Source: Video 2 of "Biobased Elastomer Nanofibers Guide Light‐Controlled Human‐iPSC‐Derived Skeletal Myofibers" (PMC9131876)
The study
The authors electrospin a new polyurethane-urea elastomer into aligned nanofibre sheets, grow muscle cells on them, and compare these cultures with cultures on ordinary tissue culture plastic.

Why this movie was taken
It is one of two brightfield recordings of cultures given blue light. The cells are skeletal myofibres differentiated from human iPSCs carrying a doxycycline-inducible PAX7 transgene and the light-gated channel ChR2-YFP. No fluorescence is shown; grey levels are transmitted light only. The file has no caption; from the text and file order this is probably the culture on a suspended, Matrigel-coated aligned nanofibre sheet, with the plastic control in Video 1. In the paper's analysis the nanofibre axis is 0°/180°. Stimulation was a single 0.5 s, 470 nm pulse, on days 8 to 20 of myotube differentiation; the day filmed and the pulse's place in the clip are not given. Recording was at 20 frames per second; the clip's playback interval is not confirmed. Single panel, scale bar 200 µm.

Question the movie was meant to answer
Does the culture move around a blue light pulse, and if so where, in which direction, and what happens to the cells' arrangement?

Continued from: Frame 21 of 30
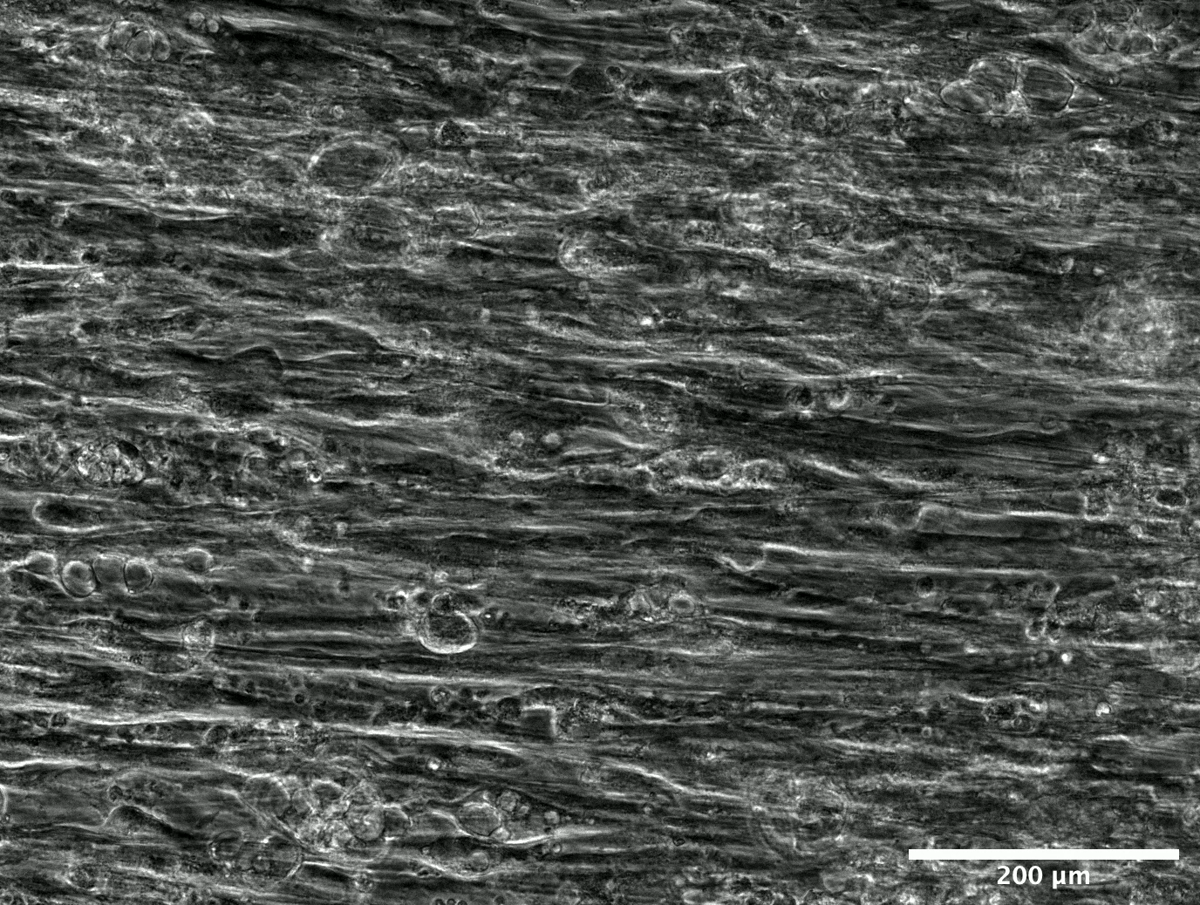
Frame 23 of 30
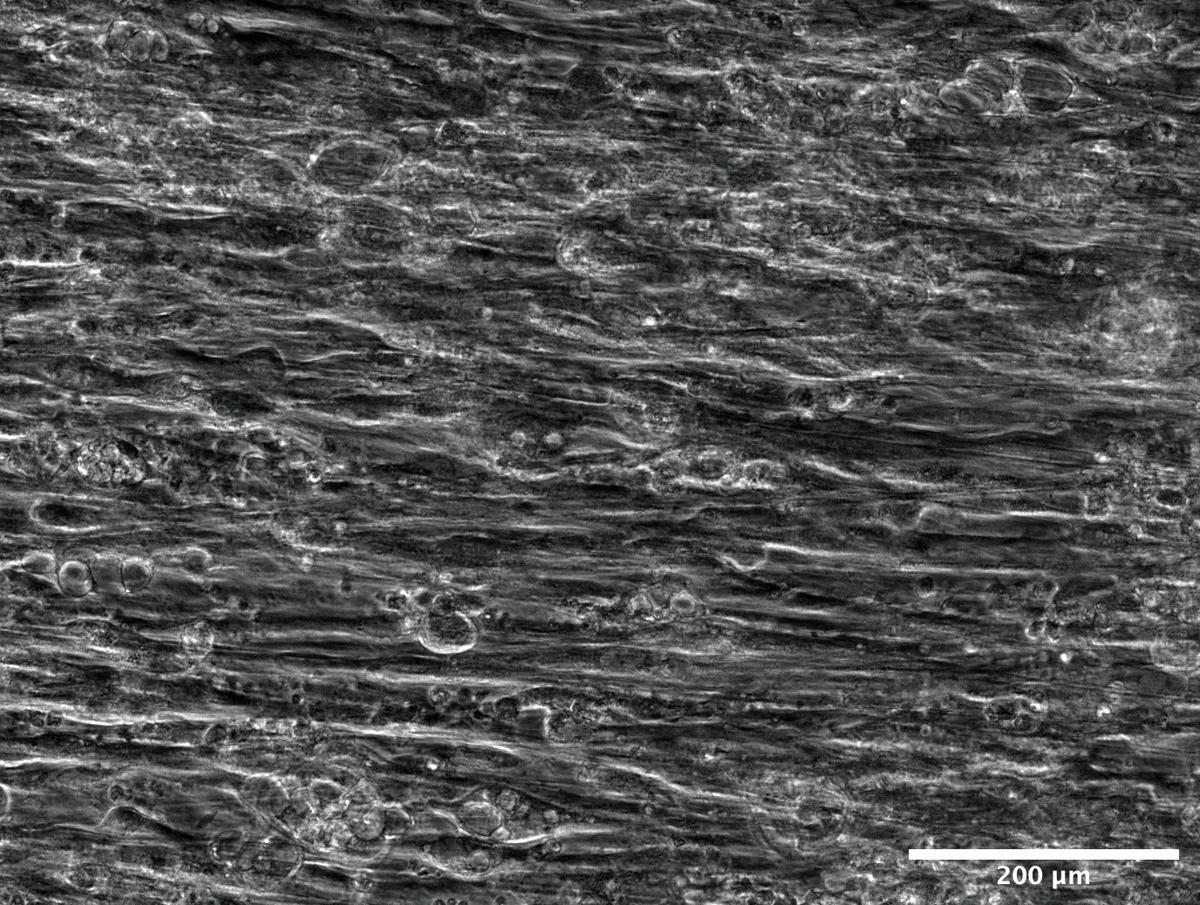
The myofibre sheet keeps relaxing, and its recoil is fastest here. The row of rounded bodies moves another 2 µm away from the large blister-like body, and the oval body above it follows by about 1.5 µm. The dark hump returns by a further 1.5–2 µm in the opposite direction. The granular cluster and the large blister barely move, as they did during the pull.

Bands that slid apart are still reversing in their own directions, which continues to favour elastic recoil over a new contraction on one side. As active tension falls, probably because the sarcoplasmic reticulum takes calcium back up, stretched matrix attachments and neighbours pull the bands home.

The return is still partial: the hump is about half-way back and the row a little less. The bright edge beyond the blister slides back by 5–6 µm but remains about 20 µm from where it began, with the space behind it open. Elsewhere the bands stay parallel and untorn.

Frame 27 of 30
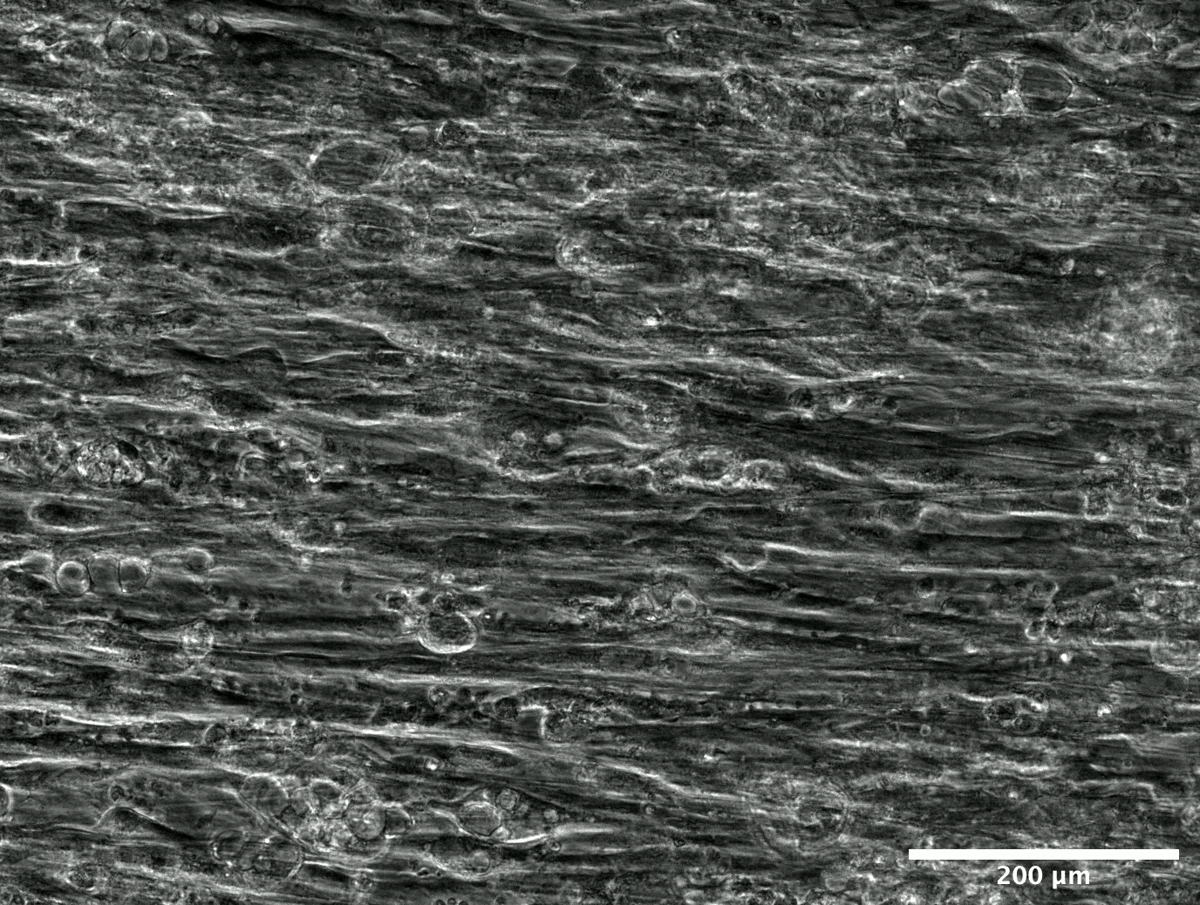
The myofibre sheet is near the end of its relaxation, since the recoil continues in the same direction but is much smaller and slower. The row of rounded bodies slides about 1.5 µm further from the large blister-like body, and the oval body above it by about half that. The dark hump still edges back its own way by about 0.5 µm, which agrees with opposed recoil. The granular cluster and large oval cell are still.

The row has now recovered somewhat over half of its displacement, which makes elastic return after a contraction more likely than passive settling. Recoil slows when active tension is low and stretched attachments are near rest length. Calcium reuptake remains an inference here.

The outline of the oval body below the large oval cell sharpens slightly, so the layer may also be settling in height, though focus could contribute. The bright edge beyond the blister lags about 17 µm from its start. The other bands remain parallel and untorn.

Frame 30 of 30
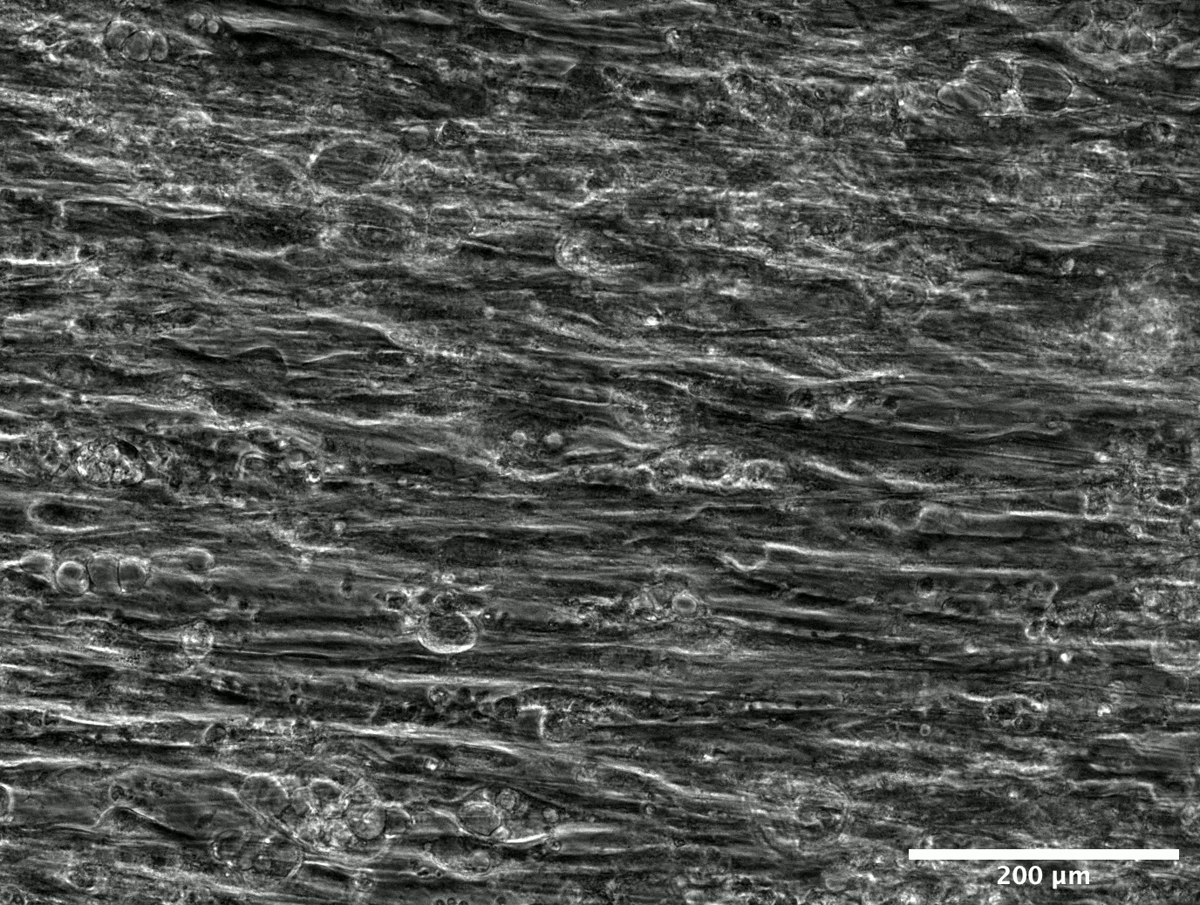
The myofibre sheet has come nearly to rest, with most places shifting less than 0.2 µm, so active pull and elastic recoil are both small now. The row of rounded bodies, the oval body above it, the dark hump and the large blister-like body keep their places to within about 0.3 µm.

The row moved nearly 8 µm along the myofibre axis and has recovered about 60% of it, which leaves it about 3 µm from its start; other mobile bands have recovered a similar share. One contraction followed by incomplete recoil explains this better than passive settling. Some tension may remain, or matrix and attachments may return slowly.

The sheet keeps its mean direction and its degree of alignment. The exception is the bright edge beyond the blister, which stays about 16 µm from its start with an open space behind it, so one attachment there has probably slipped or torn.

If these are consecutive frames at 20 per second, the outward movement took about 0.6 s, similar to the 0.5 s pulse. With its simultaneous onset across the field, this makes a light-evoked contraction probable. The pulse is unmarked and the interval unconfirmed, so spontaneous contraction is not excluded.

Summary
Myofibres aligned in parallel, probably guided by nanofibres beneath, form a sheet that pulls mainly along one axis. In ChR2-expressing muscle, blue light depolarises the membrane, calcium leaves the sarcoplasmic reticulum and sarcomeres shorten. This movie shows only the mechanical outcome.

The sheet was still through frame 4, stirred slightly by frame 5 and moved abruptly across the field at frame 6, its fastest outward step. It kept shortening ever more slowly until frames 17–18, when about three quarters of the field had moved more than 2 µm. The row of rounded bodies had slid nearly 8 µm toward the almost stationary blister-like body, and a dark hump about 6 µm the opposite way. Within the row, one stretch of about 60 µm shortened by roughly a tenth. From frames 18–19 the bands reversed in their own directions, fastest up to frame 23, and by frame 30 mobile places had recovered about 60–65%. This is most simply one contraction and partial elastic recoil. At 20 consecutive frames per second the pull lasted about 0.6 s and most recoil 0.25 s, but the interval is unconfirmed, and missing frames around the abrupt steps to 6 and 23 cannot be excluded.

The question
The movie answers most of it. The culture moves across most of the field, in amounts that differ between bands and are small around the blister. After a first step with some cross-axis and height change, motion runs mainly along the shared axis, with opposed directions in different bands, as expected if aligned cells shorten between anchorages. Mean direction and degree of alignment are unchanged at the end. One local separation appears: a cell edge is drawn about 29 µm and stays about 16 µm from its start.

In Video 1, probably the plastic control, cells are less evenly aligned. Motion again starts suddenly, by frame 3, but several myofibres crumple and pull away, and displaced places return little (median about a sixth). This fits reports that contractile myofibres detach from rigid plates while suspended nanofibres allow recoil (PMC10478173).

Almost every moving place starts within two frame intervals, so a shared trigger, probably the light, is likely. The pulse is unmarked and no unstimulated clip is shown, so the movie does not prove it.

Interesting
1. The blister-like body hardly moves while bands on either side of it move toward it. It probably sits near a balance point between opposing pulls, or over a firm attachment. The stillness and convergence are fairly certain, the cause is not. Vinculin staining, or cutting one side by laser, could distinguish these.

2. Neighbouring bands slip past each other from the first step of contraction and slip back during recoil. Myofibres may differ in ChR2 level, maturity or anchorage. I am confident of the slip, not of its cause. Imaging calcium (red-shifted indicator) and YFP, then staining sarcomeres in the same cells, would test this.

3. One rounded body loses its outline at frame 6. Its edge then travels several times further than its surroundings, leaving a space that remains at frame 30. A focus shift cannot explain such travel. A myofibre end or loosely attached cell probably lost part of its anchorage; I am moderately confident. Repeated pulses with a membrane dye and z-stacks would show whether it is a tear and whether it grows.

